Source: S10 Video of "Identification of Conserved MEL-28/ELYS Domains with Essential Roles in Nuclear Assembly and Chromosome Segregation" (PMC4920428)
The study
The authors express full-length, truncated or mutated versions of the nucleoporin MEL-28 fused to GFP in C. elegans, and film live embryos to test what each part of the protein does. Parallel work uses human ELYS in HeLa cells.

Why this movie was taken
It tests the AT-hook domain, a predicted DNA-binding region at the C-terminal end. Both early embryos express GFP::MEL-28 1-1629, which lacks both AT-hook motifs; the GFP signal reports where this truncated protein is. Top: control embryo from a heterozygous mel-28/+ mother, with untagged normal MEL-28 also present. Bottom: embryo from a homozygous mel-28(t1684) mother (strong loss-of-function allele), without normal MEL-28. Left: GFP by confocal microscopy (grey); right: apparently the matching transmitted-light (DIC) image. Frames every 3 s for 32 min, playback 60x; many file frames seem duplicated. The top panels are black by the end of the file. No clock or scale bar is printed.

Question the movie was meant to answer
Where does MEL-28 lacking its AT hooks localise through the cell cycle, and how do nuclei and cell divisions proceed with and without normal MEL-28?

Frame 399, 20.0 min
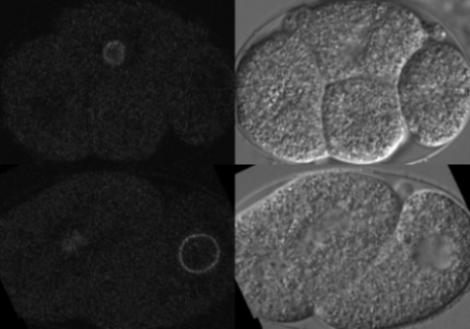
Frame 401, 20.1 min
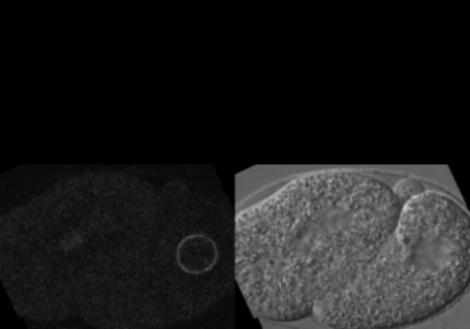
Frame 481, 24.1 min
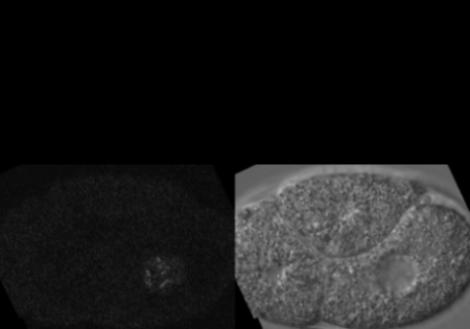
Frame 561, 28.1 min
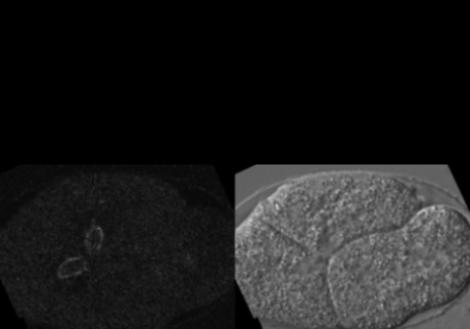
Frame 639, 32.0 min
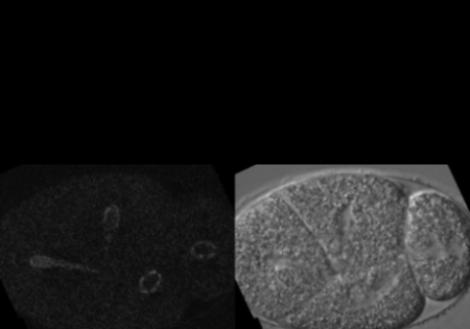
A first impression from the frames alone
Sister nuclei become teardrops joined by a GFP-positive strand that persists for minutes after the cells have divided. Seen: from about 29.2-30.1 min each AB daughter nucleus trails a thin tail toward the same end of the shared boundary. At 32.0 min the more anterior nucleus is comet-shaped with a long bright tail, and its sister has a shorter one. The tails appear only once the nuclei move apart, although the cells separated at about 22-23 min. Established: chromatin bridges can follow incomplete replication, poor condensation or poor resolution. Inference: an AT-hook-less MEL-28 that lets go of anaphase chromatin may leave a bridge that becomes enclosed by envelope and decorated with MEL-28. A drawn-out membrane tube without DNA would look the same. The background does not predict this structure, and it appears in only one of the two second-cycle divisions.

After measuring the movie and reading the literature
DNA-bridge tether between sister nuclei, already reported
In one worm embryo whose MEL-28 protein lacks its DNA-binding end, the two front sister nuclei stay joined by a thin glowing strand for minutes after their cell has divided; the paper already shows this and attributes it to chromosomes that failed to separate.

What cannot be tested comes first: this movie has no DNA marker and one focal plane, so whether this strand contains DNA, and whether it is unbroken in depth, is inferred. Only one embryo of this genotype is filmed.

When chromosomes stay entangled, a thread of DNA can be caught in the cleavage furrow and hold two new nuclei together. That is very probably what happens here, and the authors say so.

The strand is real. In the embryo without normal MEL-28, the two AB daughter nuclei become pear-shaped and are joined by a thin GFP line that bends near the boundary between the cells. Against distance-matched paths through the same cytoplasm it stands out in 4 of 6 time windows and is continuous in 2 of 6. It is not significant in frames 601-607 and absent in 623-629, perhaps because it left the focal plane. The same test finds no strand in 10 of 10 windows from three embryos carrying other MEL-28 constructs, including full-length. The P1 daughters give one marginal, discontinuous value in three and show no visible strand. The heterozygous control shows none but ends about 4 min after its AB division, and the loop2 mutant is too abnormal to compare.

The connection probably precedes the tails: at 25.5 min the re-forming nuclei already point at each other, about 26 pixels apart, and later reach about 90 pixels.

GFP::MEL-28 cannot distinguish a DNA bridge from an empty envelope tube, but a fixed embryo of the same genotype in Fig 6E has comet-shaped AB daughter nuclei whose tail contains DNA and nucleoporins, beside compact P1 daughters. The text reports trapped AB nuclei in 5 of 7 embryos and names chromatin bridges. Fig 6A displays the converging tails in what appears to be this embryo, about 2.5 min after the file ends. S2 Fig includes an embryo of this genotype with round AB nuclei and no tail, which fits incomplete penetrance.

The first reader's cause, that the truncated protein lets go of anaphase chromatin, is not supported: GFP fades similarly in the first division without a visible strand, and the AT hooks are dispensable for mitotic chromatin binding. The authors suggest stalled replication or DNA breaks; that remains open.

The nearest other paper opened describes bridges trapped at the cleavage plane in worm embryos after replication or condensin defects. The finding is sound, ordinary for this genotype and already in the source paper; only one embryo's stretching time course is unplotted.

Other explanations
1. Pore-bearing membrane tube without DNA: about 6%. GFP alone cannot exclude it; Fig 6E DNA tails argue against it.
2. Unrelated envelope folds, or nuclei pulled by centrosomes, that align: about 3%. Against: continuous path in 2 of 6 windows and facing nuclei beforehand. No z-stack to settle it.
3. Noise, compression or repeated frames: under 1%.
4. Midbody or polar-body remnant: under 1%. S5 and S9 show compact dots, probably a polar body, without strands; these dots were masked in four of the seven S5/S9 control tests.
The first reader's idea that truncated MEL-28 lets go of anaphase chromatin is not supported as a cause: GFP also fades in late P0 anaphase, which shows no visible strand, and the paper finds AT hooks dispensable for mitotic chromatin association.

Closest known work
PMC4920428 (source, opened): same genotype, movie and structure, with DNA shown in a fixed embryo; only the time course is unplotted. Nearest other paper opened: PMC5820297 (LEM-3; passages): chromatin bridges trapped at the cleavage plane in C. elegans embryos after mcm-7, capg-1, top-2 or hcp-6 loss, some lasting into the next division; different trigger, histone rather than nucleoporin marker. PMC12528419 (abstract only, not opened): human daughter nuclei joined by bridges are under tension. Left as new: nothing but one embryo's stretching kinetics.

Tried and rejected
Noise: rejected in 4 of 6 windows. Frame duplication: rejected. General feature of four-cell GFP::MEL-28 embryos: no strand in 10 control windows, though sensitivity in those dimmer or differently scaled movies was not calibrated. P1 tether: 1 of 3 windows marginal, not continuous, not claimed. Continuous visibility: rejected (601-607 and 623-629). Bridge at AB anaphase itself: not seen, because GFP is faint or out of plane at 20-21 min. Two runs failed without results; a check only located control nuclei.

